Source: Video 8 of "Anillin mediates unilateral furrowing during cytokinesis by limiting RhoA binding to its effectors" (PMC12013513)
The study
The authors film the first division of the one-cell C. elegans zygote and test which parts of the anillin protein ANI-1 matter for the contractile ring. They deplete endogenous ANI-1 by RNAi and express RNAi-resistant tagged versions.

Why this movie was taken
It compares ANI-1 variants, all in ani-1(RNAi) embryos. Only NMY-2::mKate (non-muscle myosin II) is shown, in a fire-type colour scale (dark blue low, yellow high). Panels: top left, full-length FLAG::ANI-1 WT; top right, C-term (RhoA-binding, C2 and PH domains); middle left, Link+C-term (disordered linker plus C-terminus); middle right, N-term+Link (myosin- and actin-binding domains plus linker); bottom left, FLAG C-term and GFP N-term+Link as two separate proteins. Each is an end-on view of the division plane, a maximum projection of the equatorial zone rebuilt from 21 z-planes 1.5 µm apart. Signal fades towards the bottom, away from the objective. Images every 15 s; clock from furrow onset, 0 to 285 s. Panels can go black before the movie ends. Embryos uncompressed; no scale bar visible.

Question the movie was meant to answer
How do the amount and distribution of myosin around the ring, and the way the ring closes, compare between the variants?

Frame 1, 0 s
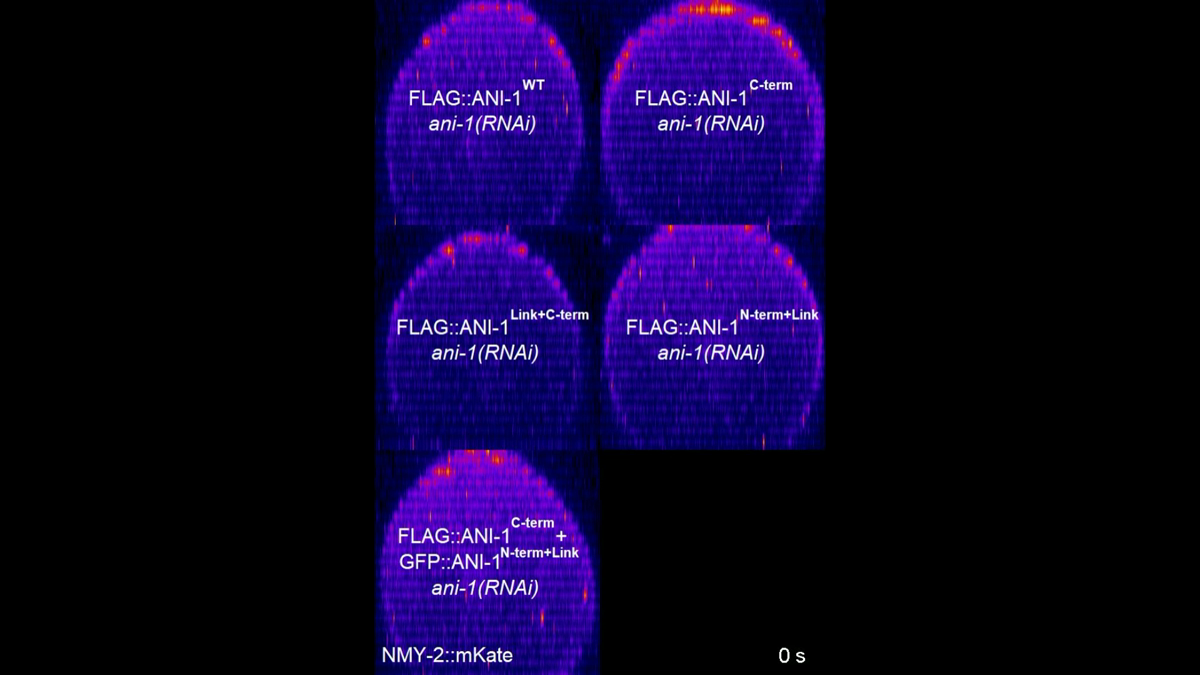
The one-cell zygote is about to split by tightening an actomyosin ring beneath its equatorial membrane. In this system, spindle signals activate RhoA at the equator, and RhoA drives actin assembly through formin and, through Rho kinase, activates the myosin NMY-2. Anillin (ANI-1) can bridge these parts: its N-terminus binds myosin and actin, its C-terminus binds active RhoA and membrane, and a disordered linker joins them. Earlier work showed that zygotes lacking ANI-1 close their rings more symmetrically instead of from one side (PMC10709429). The variants here ask which domains set myosin level and distribution, and whether both halves must sit in one molecule.

At furrow onset, every ring is still at full cell circumference, with no visible ingression. Myosin is already on the equatorial cortex as discontinuous patches, probably clusters not yet compacted into a continuous band. The C-term zygote carries the brightest, most extended arc, whereas the others, especially WT and Link+C-term, show sparser patches. In the study's companion end-on film, a zygote depleted of ANI-1 with no transgene also starts with more equatorial myosin than its control, so the strong C-term arc may reflect missing anillin function rather than an action of the C-terminus. Cytoplasmic myosin is highest in the two-protein zygote and lowest in Link+C-term, with N-term+Link close to WT. Because signal fades with depth, the weak far cortex cannot yet be read as true asymmetry.

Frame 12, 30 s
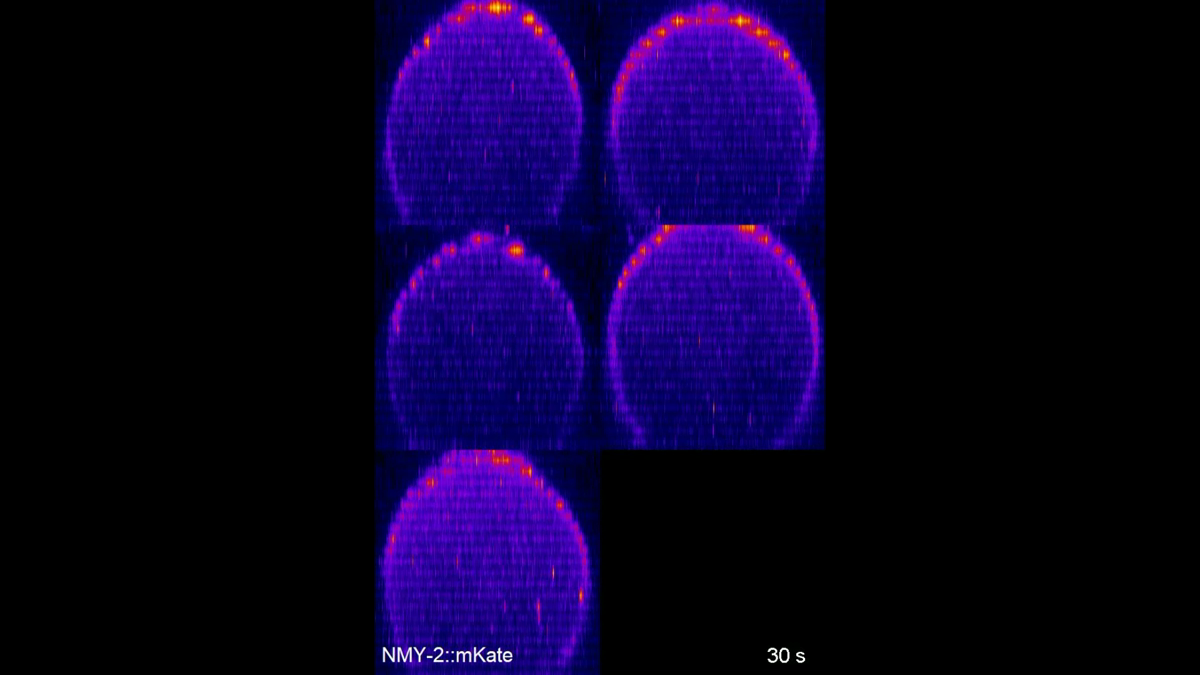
Myosin is loading onto the equatorial cortex in all five zygotes, and the scattered patches are joining into a band, as expected if active RhoA keeps recruiting NMY-2 and cortical flow gathers it. WT gains brighter clusters, and N-term+Link now has a nearly continuous beaded band down both sides while its cytoplasmic signal drops by roughly a sixth, more than in the other zygotes. That drop fits movement from cytoplasm to cortex, though bleaching could contribute. Myosin can evidently accumulate here without anillin's RhoA-binding end, probably because RhoA also acts through Rho kinase. The crown of this ring lies outside the imaged volume.

The C-term zygote still has the longest strong arc, and its ring has begun to constrict: both flanks have moved slightly inward, and the arc nearest the objective has flattened below a fainter outer rim. The other rings remain close to full size. Link+C-term stays sparse and beaded, and the two-protein zygote gains only modestly over a high cytoplasmic pool.

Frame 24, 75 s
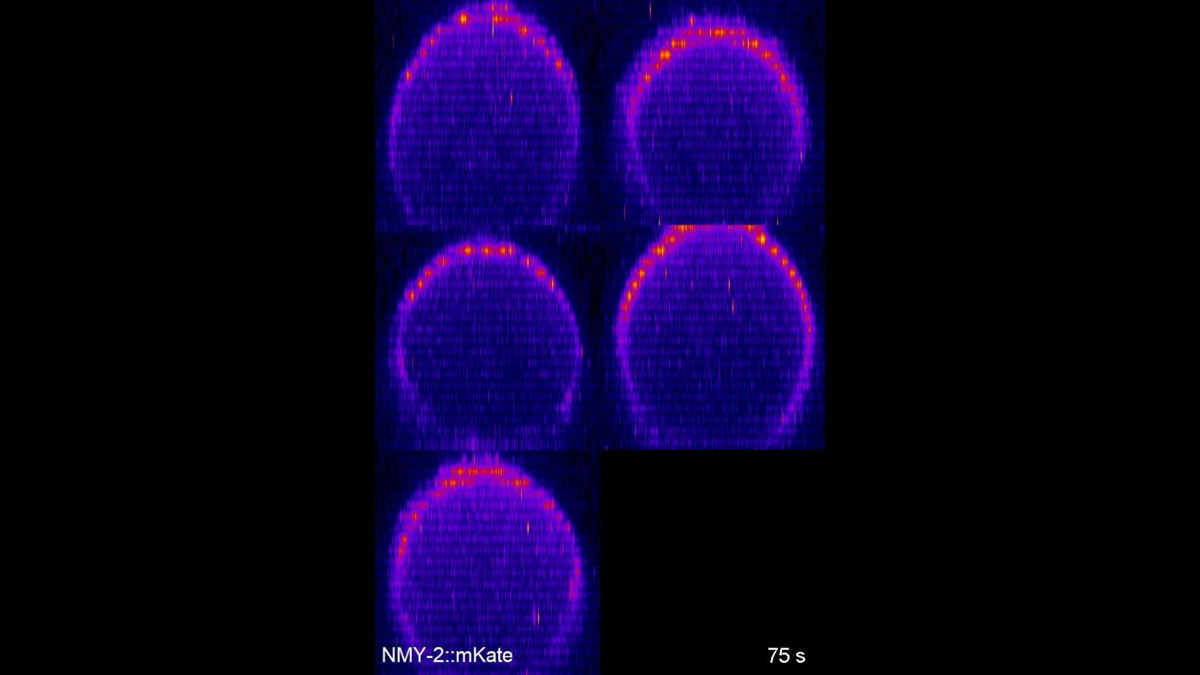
All five rings now begin to tighten, but not equally, and most are still loading myosin: N-term+Link, Link+C-term and the two-protein zygote all gain cortical NMY-2, while C-term holds about level. The C-term zygote leads: its ring has pulled in on both flanks and on the side nearest the objective, leaving the un-ingressed cortex as a faint halo outside it. This visible part closes fairly evenly. A ring without anillin's myosin- and actin-binding domains can therefore hold abundant NMY-2 and contract. Losing that crosslinking may even remove a brake, though this is a guess from one embryo.

N-term+Link now rivals C-term, with thick, nearly continuous myosin on flanks that have just begun to move inward. In the two-protein zygote, the near-side arc has descended below an outer rim, the flanks have narrowed, and cytoplasmic myosin has fallen, through recruitment, bleaching or both. Link+C-term has gathered its sparse clusters into a short near-side band and is slightly narrower, mostly from one flank. WT has barely constricted and stays patchy; its bright near-side clusters peaked around 45 s and have since weakened, so cluster build-up alone does not start ingression. One-sided closure cannot be judged yet.

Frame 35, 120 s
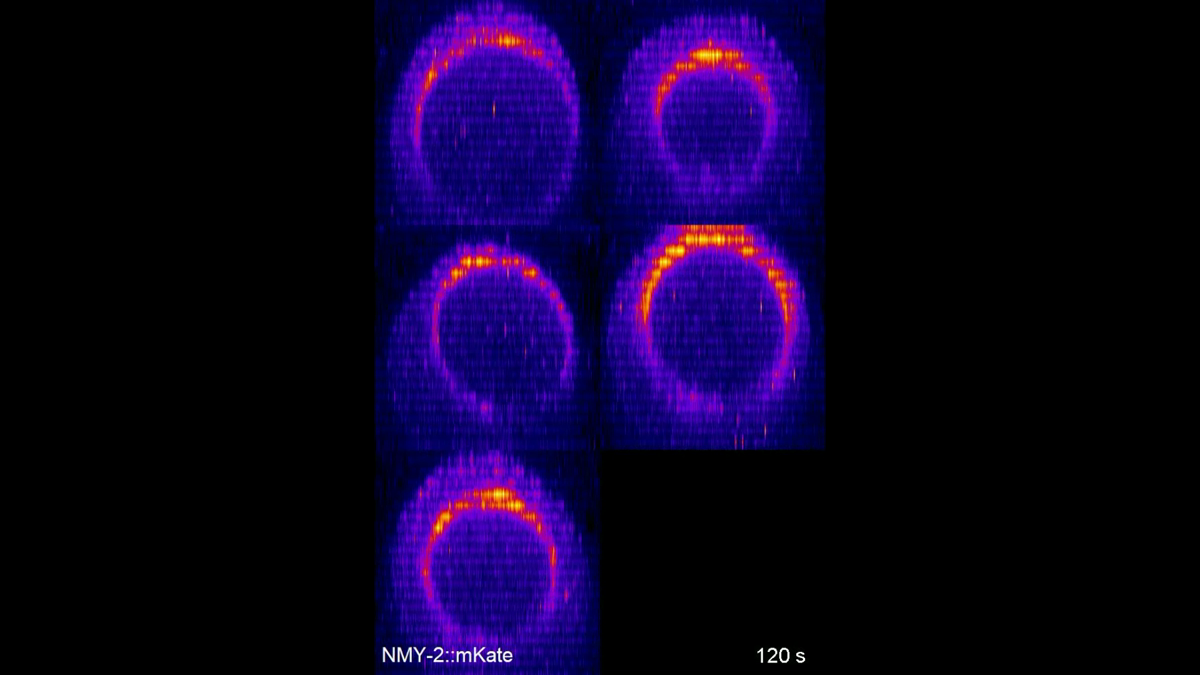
All five zygotes are now constricting, and closure geometry separates them. The WT ring, slowest to start, has pulled inward from one flank and from the near side, while its opposite flank still lies on the cortex. Link+C-term closes similarly off-centre. Because these flanks lie at similar depth, signal fade cannot explain this asymmetry.

The C-term ring is smallest and, like the two-protein ring, has drawn in almost equally from both flanks; N-term+Link is intermediate. One-sided closure thus seems to accompany a linker joined to the RhoA- and membrane-binding end, and supplying both halves separately does not restore it. Perhaps that linkage lets local contraction reinforce itself, but each variant is one embryo.

Myosin has brightened in every ring, as expected if constriction compacts it while recruitment continues. N-term+Link now has the most intense band yet is wider than C-term, and sparse Link+C-term has narrowed about as much, weakening the earlier link between myosin level and progress.

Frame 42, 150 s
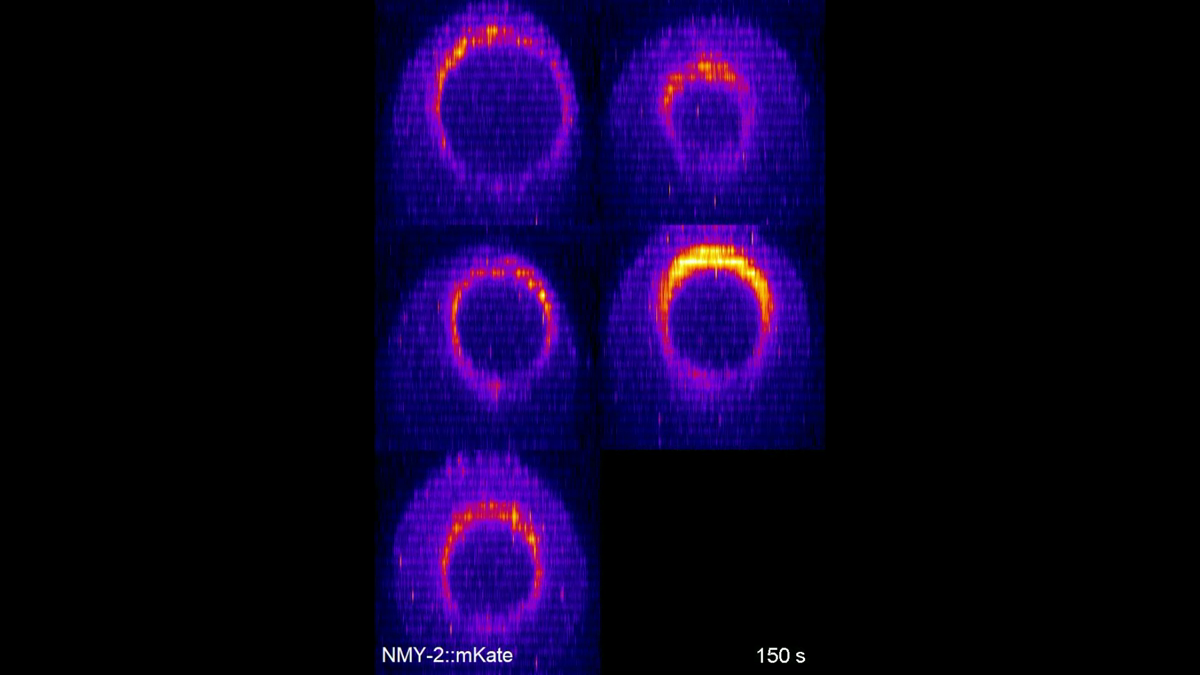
All five rings keep constricting, but over this interval myosin level does not predict pace. N-term+Link and Link+C-term lose the most width, each more than a quarter, although N-term+Link now carries over three times as much ring myosin. Link+C-term has caught up with the two-protein ring and is no longer sparse: its myosin now roughly matches WT and C-term. WT stays widest because it both started later and narrows least. Force probably depends on how filaments are organised as well as on motor number.

N-term+Link has condensed its beaded band into a thick, continuous bright arc. The near arcs of the C-term and two-protein rings dim, but their flanks hold or brighten slightly, so these rings mainly lose myosin as they shorten, with greater depth contributing to the near-arc fading. Such loss in step with perimeter is known in this zygote (PMC6063732). The N-terminal half need not explain the bright arc: in the companion film, a zygote depleted of ANI-1 with no transgene builds a similar one. N-term+Link may therefore simply behave like loss of anillin.

WT closure remains off-centre: its near arc holds almost still while one flank and the far side advance. Link+C-term also stays eccentric, but both flanks now move similarly, so its bias is inherited rather than growing. C-term and two-protein rings remain nearly concentric; N-term+Link is only slightly offset.

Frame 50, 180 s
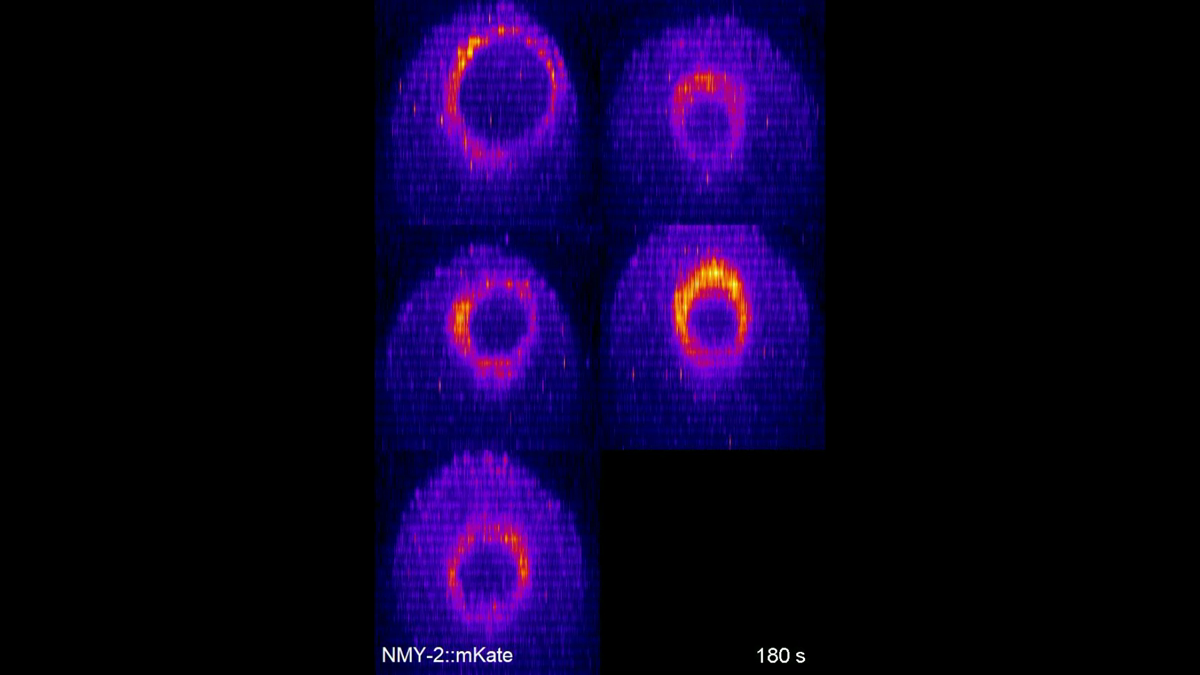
The N-term+Link zygote now closes fastest: both flanks and the near arc sweep inward, leaving its ring almost as small as the early-starting C-term ring. High myosin may help it here, although the dimmer C-term and two-protein rings still constrict steadily. N-term+Link's near arc stays at its brightest until about 165 s and then fades as it moves deeper, while both flanks keep brightening. Total ring myosin falls by about a quarter, less than the ring shortens, so NMY-2 is probably being lost with constriction while what remains becomes denser. This matches the known pattern in which ring components leave as the perimeter shrinks but rise per unit length (PMC6063732); bleaching could add to the loss.

WT remains widest and one-sided: its near arc stays by the cortex while the far side travels furthest, against smaller, similar movement of the flanks. Link+C-term myosin has shifted, with the flank that had already ingressed furthest thickening while the opposite flank dims yet moves inward more. This partly recentres the ring, so one-sidedness is not fixed by where myosin is densest. C-term and two-protein rings stay nearly concentric.

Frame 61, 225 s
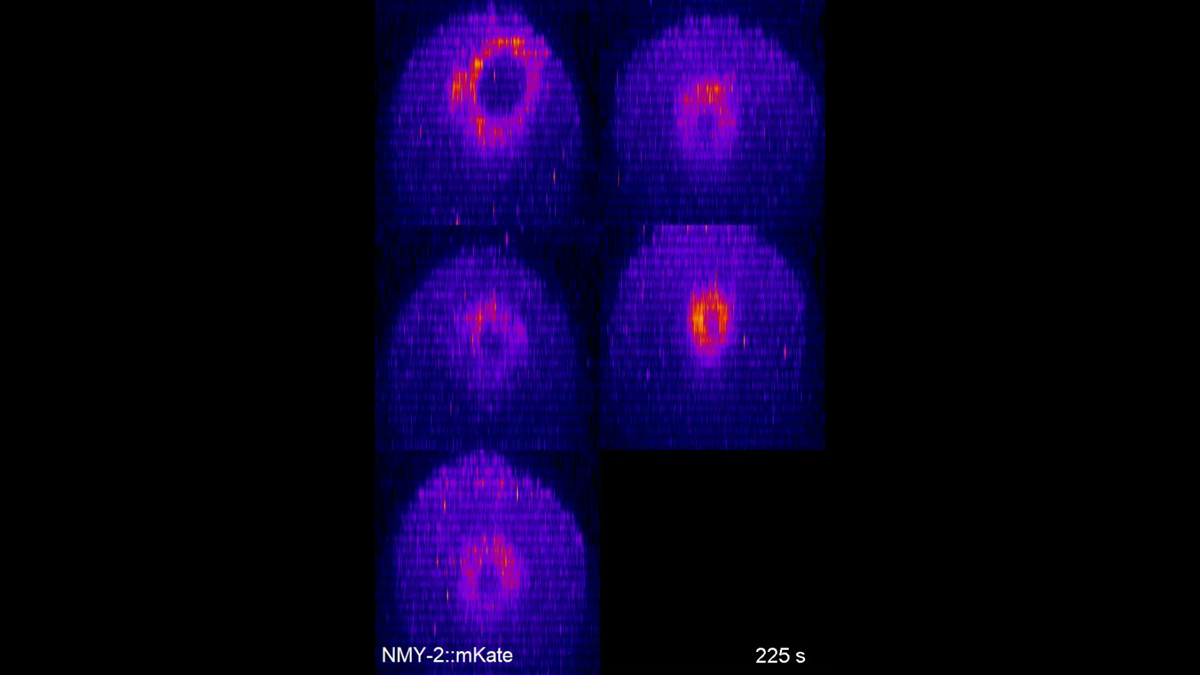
The rings are entering late closure, and the WT ring now constricts about as fast as the rest, losing roughly half its diameter. Its near arc finally leaves the cortex, yet the opening remains nearer that side, so the off-centre position persists while ingression becomes more even. One WT myosin patch lags outside the leading edge, possibly material left on the furrow membrane; in the companion film, an unperturbed control also trails myosin behind its leading flank.

The other four openings are now small. N-term+Link has overtaken C-term, whose closure has slowed; in zygotes generally, ring behaviour changes on meeting the spindle midzone, at a radius of about 3.5 µm (PMC6063732). N-term+Link keeps the most concentrated myosin, and its fading is uneven: one flank brightens near 210 s before dimming.

Link+C-term's thick flank breaks down to a faint near-side patch while its opening moves deeper, toward the cell centre. Dim Link+C-term and two-protein rings still close about as much as bright N-term+Link, so high NMY-2 is not needed to finish, although bleaching and depth may exaggerate the dimming.

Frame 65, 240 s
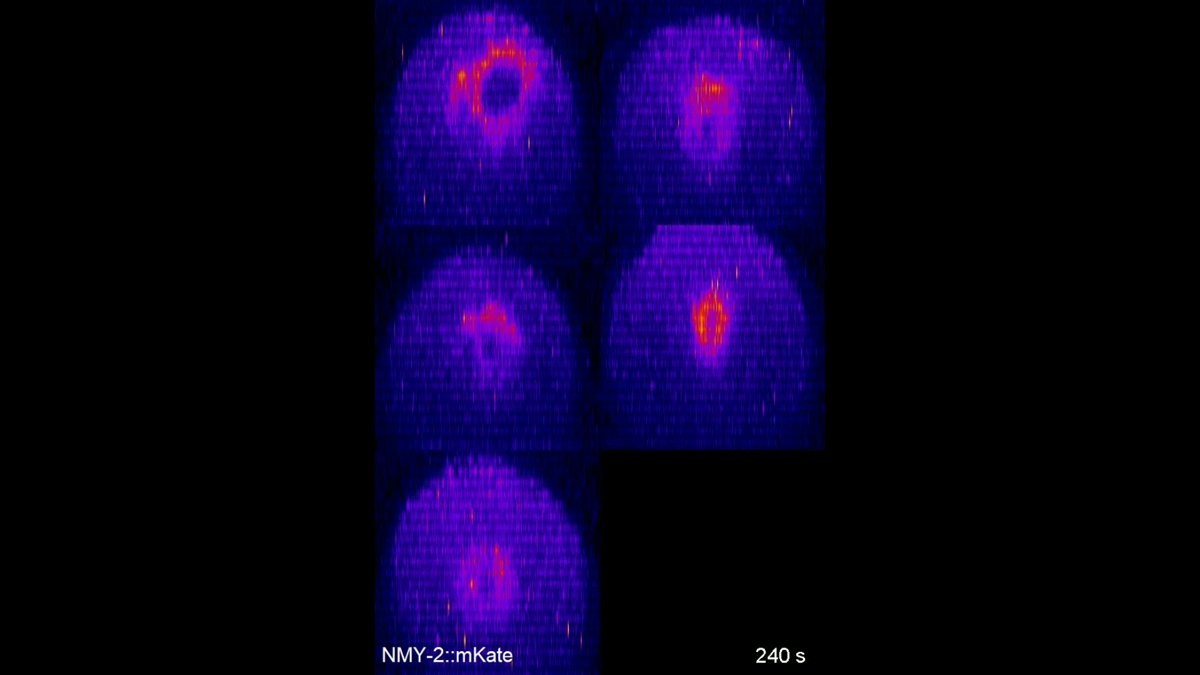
The four small rings are near the end of closure, while the WT zygote is still pulling a clear opening shut. Its near arc now does most of the moving and the far side holds almost still, the reverse of 180 s. Other zygotes with anillin also switch, with the first side to furrow leading the first half and the opposite side leading near the end (PMC6063732). The switch partly recentres the opening, so WT one-sidedness looks like a matter of timing around the ring rather than a permanent block on one arc. The myosin patch outside the leading edge persists, which fits material left on the furrow membrane.

The N-term+Link ring dims and narrows only slightly, so its rapid phase is over despite having the most concentrated myosin. The C-term ring also shrinks little, keeping a near-side cap. In the two-protein zygote, the opening is barely resolvable within fading, diffuse myosin. Link+C-term myosin forms a broader, slightly brighter near-side cap above its tiny opening, so myosin is still being redistributed or recruited there rather than only lost. Poor depth resolution limits judging final closure.

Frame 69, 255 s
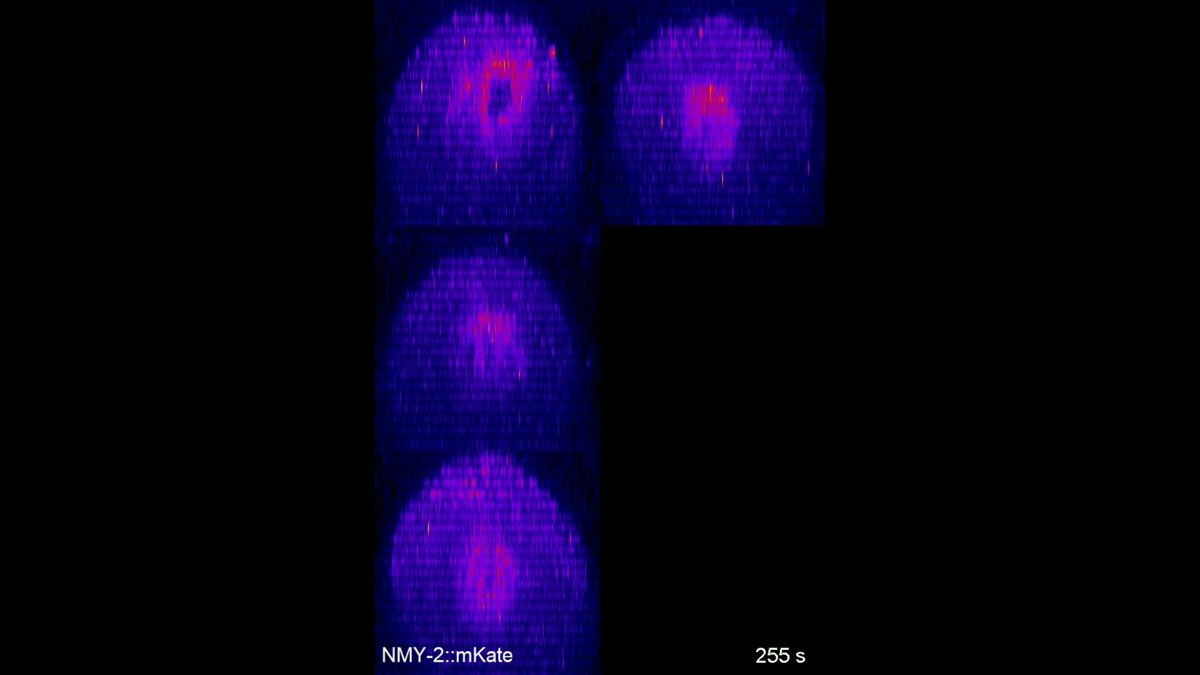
The WT zygote is making its last strong pull while the other visible rings reach or near the limit of detection. Its opening loses over a third of its width as both flanks move in, and the near arc descends while the far side stays nearly still. This continues the near-side lead of 240 s and brings the late WT opening closer to the cell centre. WT myosin dims even as the ring shortens, so NMY-2 is probably leaving, with some bleaching. The patch outside the leading edge dims too but remains distinct from the ring, so some of its myosin stays behind the advancing furrow.

C-term and Link+C-term myosin gathers into a compact patch with no clear opening, which fits closure around the spindle midzone but does not prove it. The two-protein ring narrows to a faint slit. The N-term+Link recording has ended with its opening still visible at 240 s, so its completion cannot be judged.

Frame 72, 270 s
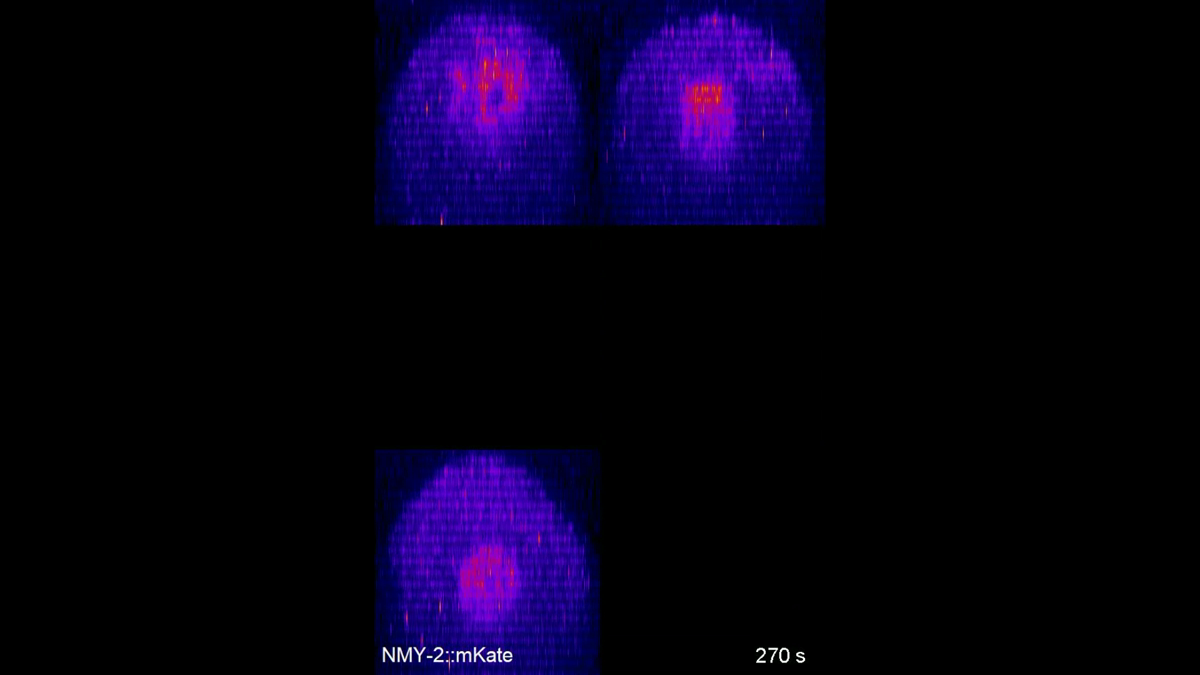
The WT zygote is the only one left with a resolvable opening. Its ring keeps drawing together, now with the near arc and the far side moving in by similar small amounts, leaving a small gap framed by thick myosin. The WT ring therefore finishes late but does not stall. The lateral patch outside its leading edge persists and stands out more sharply as the ring moves away from it. It may be myosin held on the ingressed furrow membrane rather than in the contracting ring.

In the two-protein zygote, the slit has filled into a rounded, slightly brighter myosin disc, so the ring has probably closed to below detection. Supplying the anillin halves separately evidently does not prevent this. C-term myosin returns to about the brightness it had at 240 s, after a brief dip at 255 s, so it persists here without anillin's N-terminal half rather than clearly accumulating anew, probably around the spindle midzone, which is unlabelled. The Link+C-term recording has ended, its opening already unresolved at 255 s.

